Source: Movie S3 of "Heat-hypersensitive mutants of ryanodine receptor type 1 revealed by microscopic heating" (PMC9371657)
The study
The authors use a focused 1,455-nm infrared laser to warm a small area for a short time and image calcium in HEK293 cells expressing the calcium-release channel ryanodine receptor type 1 (RyR1), either wild type or mutants linked to malignant hyperthermia.

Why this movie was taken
It shows cells induced to express the Q156K mutant; companion movies show wild type and other mutants. Cells are loaded with fluo-4, a cytosolic calcium dye that is brighter when calcium rises; its brightness also depends somewhat on temperature. Single widefield fluorescence panel in pseudocolour, no colour key (apparently black/blue low, cyan to green higher). Base temperature 24°C; laser power 25.6 mW; the heat pulse lasts 2 s and warms cells by about 10°C. The printed clock runs from -5.0 to 20.0 s, about 0.2 s per frame; zero is presumably heating onset. Scattered laser light can slightly raise the background during heating. The heated spot is not marked in the frames shown. Scale bar 20 µm; field about 138 µm wide.

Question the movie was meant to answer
Does cytosolic calcium change in these cells around a brief heat pulse, and if so when, in which direction and in which cells?

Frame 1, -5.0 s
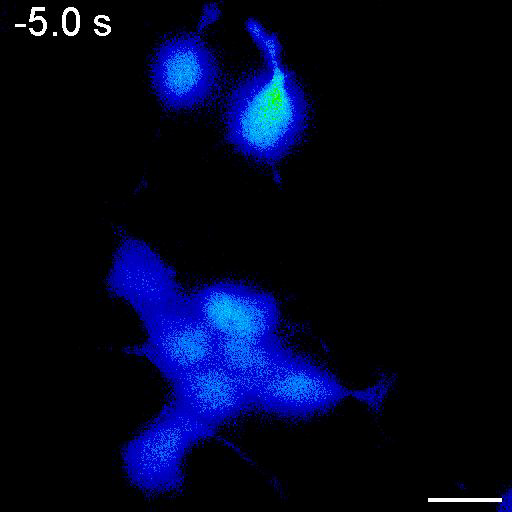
These HEK293 cells have been induced to make RyR1, the calcium-release channel of skeletal muscle, which here sits in the endoplasmic reticulum (ER). SERCA pumps load the ER with calcium while RyR1 and other leaks let it out, so cytosolic calcium at rest reflects that balance together with transport across the plasma membrane. HEK293 cells lack muscle's voltage-sensing trigger, leaving the channel to open spontaneously or through calcium-induced calcium release. In other work, malignant-hyperthermia mutations in RyR1's N-terminal region, where Q156K lies, make the channel more active, and most raise resting cytosolic calcium in HEK293 cells (PMC4482644, which did not test Q156K itself). The 2-s pulse asks whether about 10°C of warming tips this balance toward release, toward uptake by faster pumps, or neither. Warming alone also alters fluo-4 brightness, so a real calcium change should have its own time course.

Five seconds before heating, the cells look quiescent: a cluster of about seven touching cells and two separate rounder ones all give low to moderate fluo-4 signal, with no bright wavefront. One separate cell is brighter, especially where its body tapers into a process. That could mean higher resting calcium, but probably also reflects more dye or a thicker cell, since a single-wavelength dye cannot separate these. One frame cannot exclude slow spontaneous oscillations; the remaining baseline will test that.

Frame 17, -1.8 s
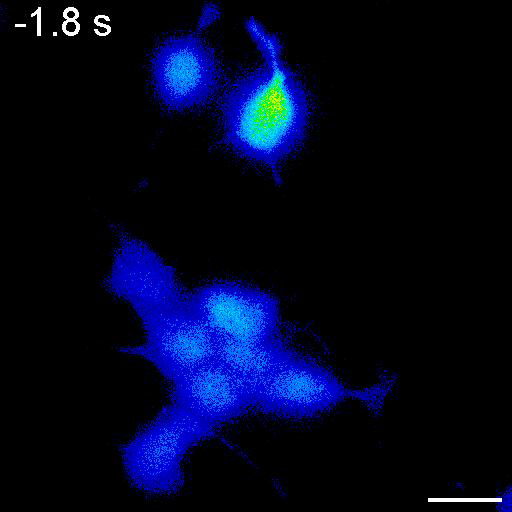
Before any heat arrives, one cell is already gaining cytosolic calcium by itself: in the separate cell with the tapering process, fluo-4 climbs gradually over about 2 s, then rises little more by -1.8 s. Its round neighbour and the cluster hold steady, which argues against a lamp or focus change, and dye content cannot change this fast. The earlier impression that all cells were quiescent therefore does not hold for this one.

The slow ramp suggests ER release, plus perhaps entry, modestly outpacing SERCA and plasma-membrane extrusion. Leaky Q156K channels could feed it, probably with some calcium-induced release, but IP3 receptors or calcium entry would look the same here. The high-signal zone expands from the taper into the body, yet a uniform rise in a cell thickest there would do likewise, so this is not proof of a wave. Any later change in this cell must be judged against its moving baseline; the steady cells are cleaner tests of heating.

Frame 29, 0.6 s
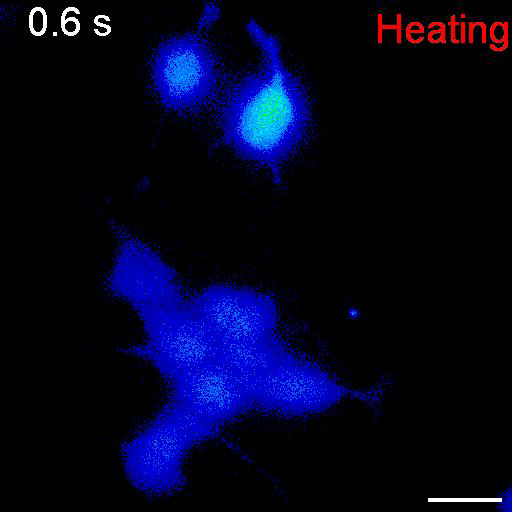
Warming makes fluo-4 fall in every cell, and the pattern suggests that calcium is leaving the cytosol as well as the dye dimming. The tapered cell's spontaneous rise had nearly levelled off and the cluster was steady up to the start of heating. Most cells have lost about a quarter or less of their eventual drop by 0.2 s and about three-quarters by 0.6 s, and no cell rises.

A local temperature gradient explains the pattern only in part. The right-hand cell, nearest the bright laser point that appears with the heat (about 24 µm away), falls clearly and the distant round cell little. But the two steepest losses are in the tapered cell, more than 50 µm from the point, and in the cluster's upper cell. These are the brightest separate cell and the brightest cluster cell, as expected if pumps clear raised calcium. In the wild-type companion movie most cells dim by no more than about a tenth under the same pulse, so heat's direct effect on the dye is probably small, though display scales may differ.

In HeLa cells, a 2-s heat pulse lowers cytosolic calcium by speeding SERCA uptake (PMC10464929), and the same probably happens here. Scattered laser light would raise the signal, so it cannot explain the drop. A modest release could still be masked. Cooling should separate these: dye dimming should reverse almost at once, while pumped calcium would return more slowly.

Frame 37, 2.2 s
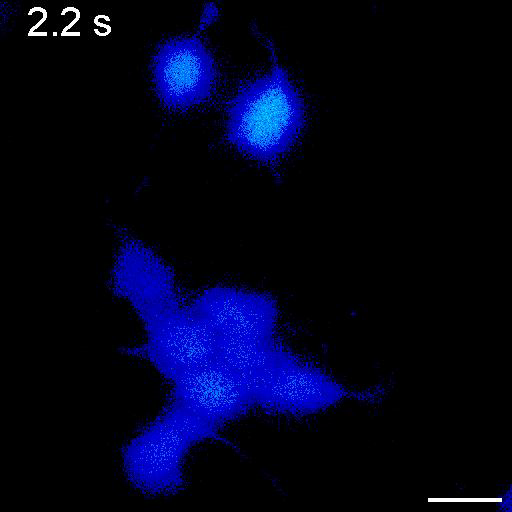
The tapered cell is probably clearing its earlier calcium rise during the heat, while no cell shows net calcium release. Its fluo-4 signal keeps falling until about 1.4 s, fading along its process too, then nearly levels off. The cluster, closer to the probable laser focus, slips only slightly further from its already dimmed level, and the round neighbour also falls a little more before steadying.

Heat dimming of the dye should track local temperature, so it does not easily explain a longer, larger fall in a more distant cell. Warmed SERCA and plasma-membrane pumps may be outpacing RyR1 leak, bringing calcium to a new, lower balance within about a second. In the tapered cell its spontaneous rise could also simply be ending, although the fall starts with the heat.

At 2.2 s the heating has just stopped and the laser point has almost gone. The cells show no overshoot and at most a small rebound, which fits poorly with dimming of the dye alone, but a single early cooling frame cannot rule out release masked by the heat.

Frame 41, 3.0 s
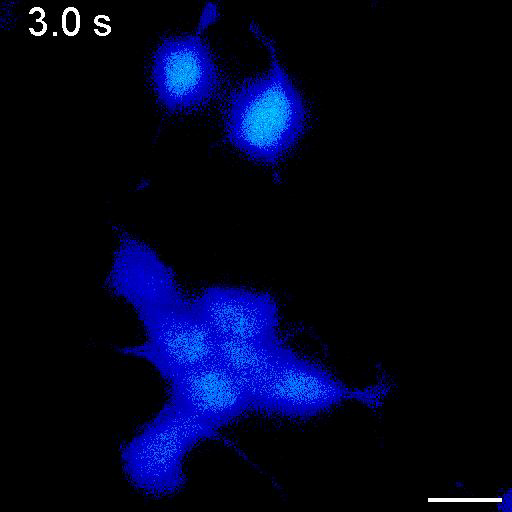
With the heat off, fluo-4 climbs back gradually over a second or more, so cytosolic calcium is probably returning as cooling slows SERCA and the plasma-membrane pumps. A dye that had only been dimmed by heat should recover almost at once, because so small a warmed volume usually cools well within a second. Instead most of the inner cluster cells have regained only about a third of their loss at 2.4 s, and the right-hand, left-centre and middle cells about two-thirds to four-fifths at 3.0 s.

The cells recover together but not equally. The lower-centre, lower-left and round separate cells are already back at or just above their pre-heat level, and the far-left cell about halfway. The upper cell has regained only a quarter of its drop and the tapered cell about a tenth. Both were the brightest of their groups before heating, so they have probably lost calcium from the cytosol for longer, perhaps into a fuller ER.

No cell shows an abrupt burst or a spreading front. In HeLa cells, calcium rises past its starting level as soon as a heat pulse ends, and similar responses occur in HEK293 cells (PMC10464929). Continued brightening beyond baseline would favour such an overshoot; a plateau there would favour simple recovery.

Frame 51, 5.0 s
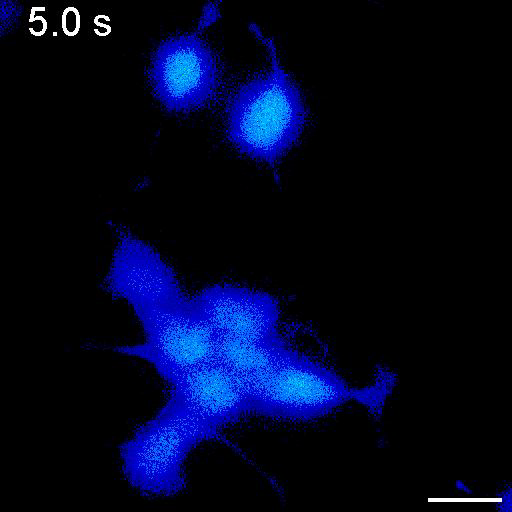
Most cells now overshoot: seven of the nine have passed their pre-heat fluo-4 level within about 3 s of the heat ending, so cytosolic calcium has probably risen above where it started. The right-hand cell climbs most steeply, to about a fifth above its starting signal, in the body and along its process. The left-centre, middle, lower-centre and lower-left cells are roughly a tenth above, and even the distant round cell is slightly above. They crossed their starting level between about 2.6 and 4.4 s, nearly together.

Residual cooling cannot take the dye past its own baseline. Timing shared by touching and separate cells makes independent spontaneous rises unlikely, so this response is probably tied to the heat pulse. Release through Q156K channels, perhaps from an ER filled further during the heat, may be outpacing pumps that have slowed again. IP3 receptors could contribute, as they dominate the overshoot in HeLa cells (PMC10464929). The smooth climb without a visible front argues against an explosive, self-amplifying burst.

Two cells do not overshoot. The upper cell is still well below its starting level, and the tapered cell stays flat near its low level at the end of heating. Dye dimming cannot last this long, so both have really lost cytosolic calcium since before the pulse.

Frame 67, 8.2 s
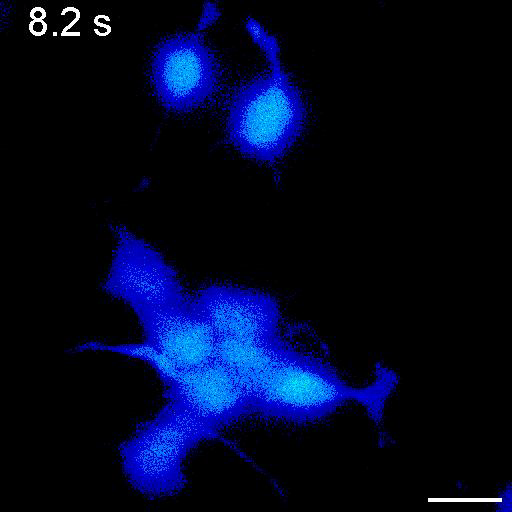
Calcium is now rising locally in thin processes, about 5 s after heating ended. The process on the cluster's left side, which had been brightening faintly since cooling, steepens at about 7.0-7.2 s. By 8.2 s, fluo-4 is clearly raised along it and in the strip beside the lower-centre cell, which probably owns it. The tapered cell's process also brightens, mostly between 7.6 and 8.2 s and earliest toward its far end, while its body hardly changes. Cooling, refocusing or stray light would not pick out these two processes.

Release through Q156K channels, amplified by calcium-induced release, could start such a local rise. A thin process has much membrane for its volume, so calcium entry or IP3-receptor release could do the same. Whether either rise will invade the cell body is not yet clear.

The shared overshoot has meanwhile slowed. The right-hand, left-centre and middle cells still creep upward, the right-hand cell standing highest above its starting level, and the upper cell holds its low level. These process rises come later and more abruptly than the overshoot, so they look like a second, separate event. Their link to heat is unproven, especially in the tapered cell, which was active before the pulse.

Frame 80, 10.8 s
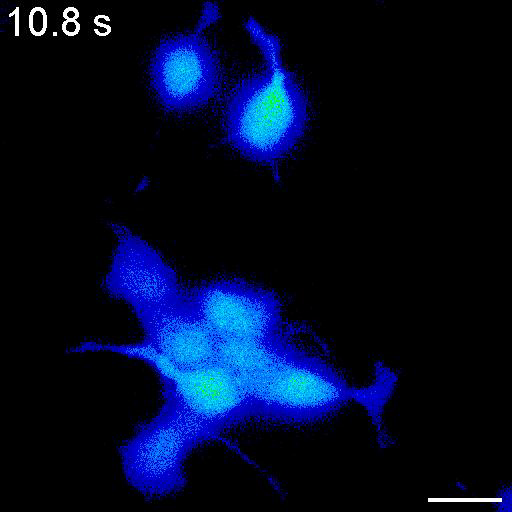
Calcium rises that began in thin processes have now invaded two cell bodies. In the tapered cell, fluo-4 brightens at the taper by 8.6-9.0 s, then through the body, strongest on the taper side by 10.8 s as the far process dims. This order fits a calcium wave that crosses the process fast and slows to roughly 10 µm/s or less in the body, probably relayed by calcium-induced release through leaky Q156K channels, though IP3 receptors could contribute. Cell thickness alone cannot explain it.

The lower-centre cell follows a similar course: its body climbs from about 8.4 s, roughly a second after its process, and fastest from about 10 s, supporting its ownership of that process. The cluster's upper cell starts separately and abruptly near 9.6-9.8 s. It gains more in the next second than any other cell in the same interval and has just regained its pre-heat level. The left-centre cell beside it only holds its slow, earlier gain, arguing against simple cell-to-cell spread.

The tapered cell's second rise, strongest toward the same end as before heating, suggests repetitive release that it can make without heat. The staggered onsets, 5-8 s after heating ended, argue against heat itself opening the channels at that moment. Heat could still have set them up. The upper and tapered cells, which release now, are the two that stayed below their starting level after the pulse, perhaps with refilled stores.

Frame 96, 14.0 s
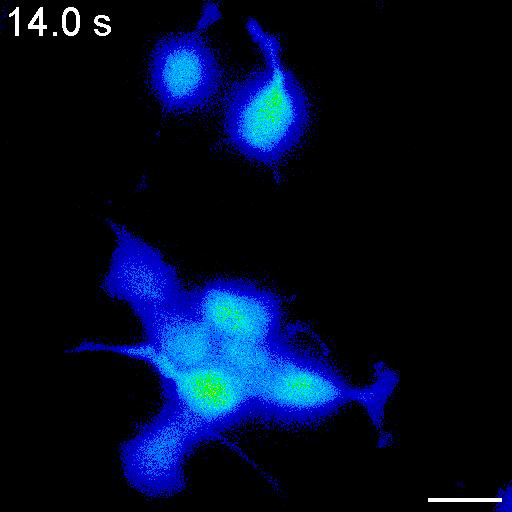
Calcium release, possibly with entry, is still outpacing clearance in the late-rising cell bodies, but the rises are slowing toward plateaus rather than exploding. The lower-centre cell gains most, its fluo-4 signal climbing to about 14.0 s, while its process holds steady. The cluster's upper cell climbs until about 12.5-13 s and then levels off, now above its pre-heat level. The tapered cell gains slightly until about 13 s and then holds, with its taper side still highest and the whole cell still below its pre-heat level. The right-hand cell also gains again, to roughly half above its starting signal, without an abrupt step.

A plateau means release and entry again roughly match removal by SERCA and plasma-membrane pumps, at a higher cytosolic calcium. In the tapered cell the process slips a little while the body holds, perhaps because thin processes have more membrane per volume and clear sooner.

The left-centre and middle cells, touching the risers, keep their earlier overshoot but make no second jump. This again argues against spread between cells; differing RyR1 expression or ER filling could explain it. Onsets scattered over seconds set these later rises apart from the shared overshoot and fit each cell's own release threshold better than a direct heat response.

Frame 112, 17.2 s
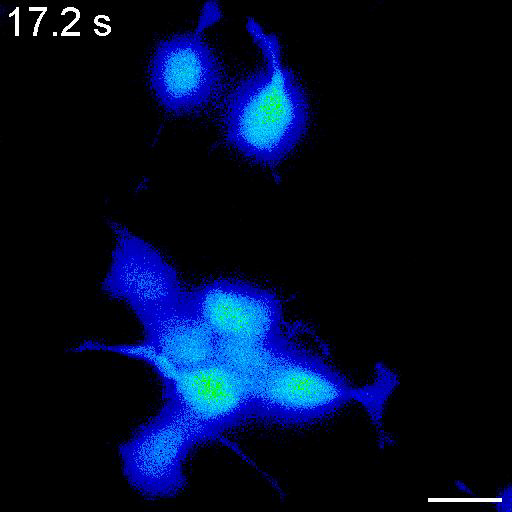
The late-rising cells are now parting: the lower-centre cell has begun to clear its calcium while the others stay high. Its fluo-4 signal is greatest from about 14 to 15.6 s and by 17.2 s it has given back nearly a fifth of that rise. The tapered and upper cells slip only slightly, so in them release plus any entry still roughly equals removal by SERCA and the plasma-membrane pumps.

The lack of a quick fall suggests continuing release, probably through leaky Q156K channels, rather than one short burst from the ER. Calcium buffering, including by fluo-4 itself, or sustained entry could also slow the decline.

Another cell joins late. The cluster's lower-left cell, flat since about 10 s, starts a small gain from about 16.4 s. The right-hand cell gains a little more. The left-centre and middle cells ease down slightly from their overshoot despite touching brighter neighbours. Now 15 s after heating ended, this staggered, cell-by-cell activity looks largely self-generated, though without an unheated control heat cannot be excluded as an influence.

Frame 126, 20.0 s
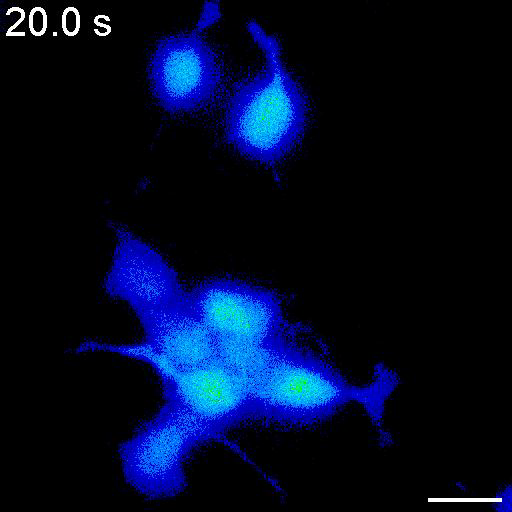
Removal is now outpacing calcium release and entry in the tapered and lower-centre cells. The tapered cell's fluo-4 signal falls gradually, faster after about 17 s and mostly on its taper side and in the process, leaving the body more even. It has lost about half of its second rise. The lower-centre cell has lost a little under half of its own. This suggests that release is waning while SERCA, plasma-membrane pumps and diffusion clear the excess. The steady round neighbour, the right-hand cell, which holds its raised level, and the lower-left cell, still gaining slightly, argue against bleaching or focus drift.

The tapered cell lost half of its first rise within about 0.5 s of heating and nearly all by 1.4 s, and regained little on cooling, whereas this unheated decline takes several seconds. That favours warming having sped clearance or curbed release, rather than the first rise simply ending, though two rises in one cell cannot settle it.

Overall, heating brought a prompt fall in fluo-4, probably in large part a true calcium fall, and no burst while the cells were warm. Cooling brought a shared overshoot in most cells, probably a heat-linked response. The later rises were staggered and confined to some cells, so their link to heat needs unheated controls.

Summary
In these HEK293 cells, cytosolic calcium is set by ER release, including leak expected through Q156K RyR1, plus entry, against removal by SERCA and plasma-membrane pumps. The tapered cell was already high at -5.0 s and rose further before heating, so some activity is spontaneous. Fluo-4 fell in every cell during heating, mostly by 0.6 s, and most steeply in the tapered and upper cells, the brightest separate cell and the brightest cluster cell. Recovery after 2 s was gradual, and wild-type cells in the companion movie dimmed far less, so much of the fall was probably real clearance. Seven of nine cells then passed their pre-heat level nearly together, between about 2.6 and 4.4 s, most strongly the right-hand cell. The upper and tapered cells stayed low. From 7 to 10 s, calcium rose in two processes and then in their cell bodies (lower-centre and tapered), and separately and abruptly in the upper cell. These rises levelled off by about 12-15 s. By 20.0 s the lower-centre and tapered cells were declining, while the upper and right-hand cells stayed high and the lower-left cell was still gaining.

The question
Yes, calcium probably changes, in two directions. It falls during heating (0.2-2.0 s) in most cells, with a smaller dye effect mixed in. It then overshoots after heating in seven of nine cells, including slightly in the distant round cell. The shared timing links this overshoot to the pulse, as in the heat-pulse overshoot of HeLa cells (PMC10464929). In companion movies, some wild-type cells also overshoot slightly, Y523S cells dip and overshoot, and R164C cells burst while still being heated. No cell here bursts during heating, though a small release could be masked. The later rises (7-14 s) in the lower-centre, tapered and upper cells are staggered. The tapered cell's pre-heat rise shows such events can occur without heat, so one pulse cannot show their cause. The colour scale is unknown, so sizes are approximate.

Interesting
1. Two late rises began in thin processes, about 1-3 s before the body. Processes may hold release sites or favour calcium entry. The order is fairly certain, the mechanism is not. Test with faster confocal imaging, calcium-free medium, and RyR1 or IP3-receptor blockers.

2. The tapered cell lost half of its first rise within about 0.5 s of heating, but its second declined over several seconds without heat. A bright wild-type cell in the companion movie also collapsed during heating, though it had started to decline about a second before. Warming may speed pumping or curb release. Confidence is moderate, with few cells. Test by heating many cells at matched points of a rise, with a temperature-insensitive ratiometric readout, and with SERCA inhibited.

3. The upper and tapered cells lost calcium for longest, missed the overshoot, and then released several seconds later; the left-centre and middle cells overshot but made no second jump. ER filling or RyR1 amount may set each cell's threshold. The difference is clear, the cause is a guess. Test with an ER calcium sensor and RyR1 staining of the same cells afterwards.

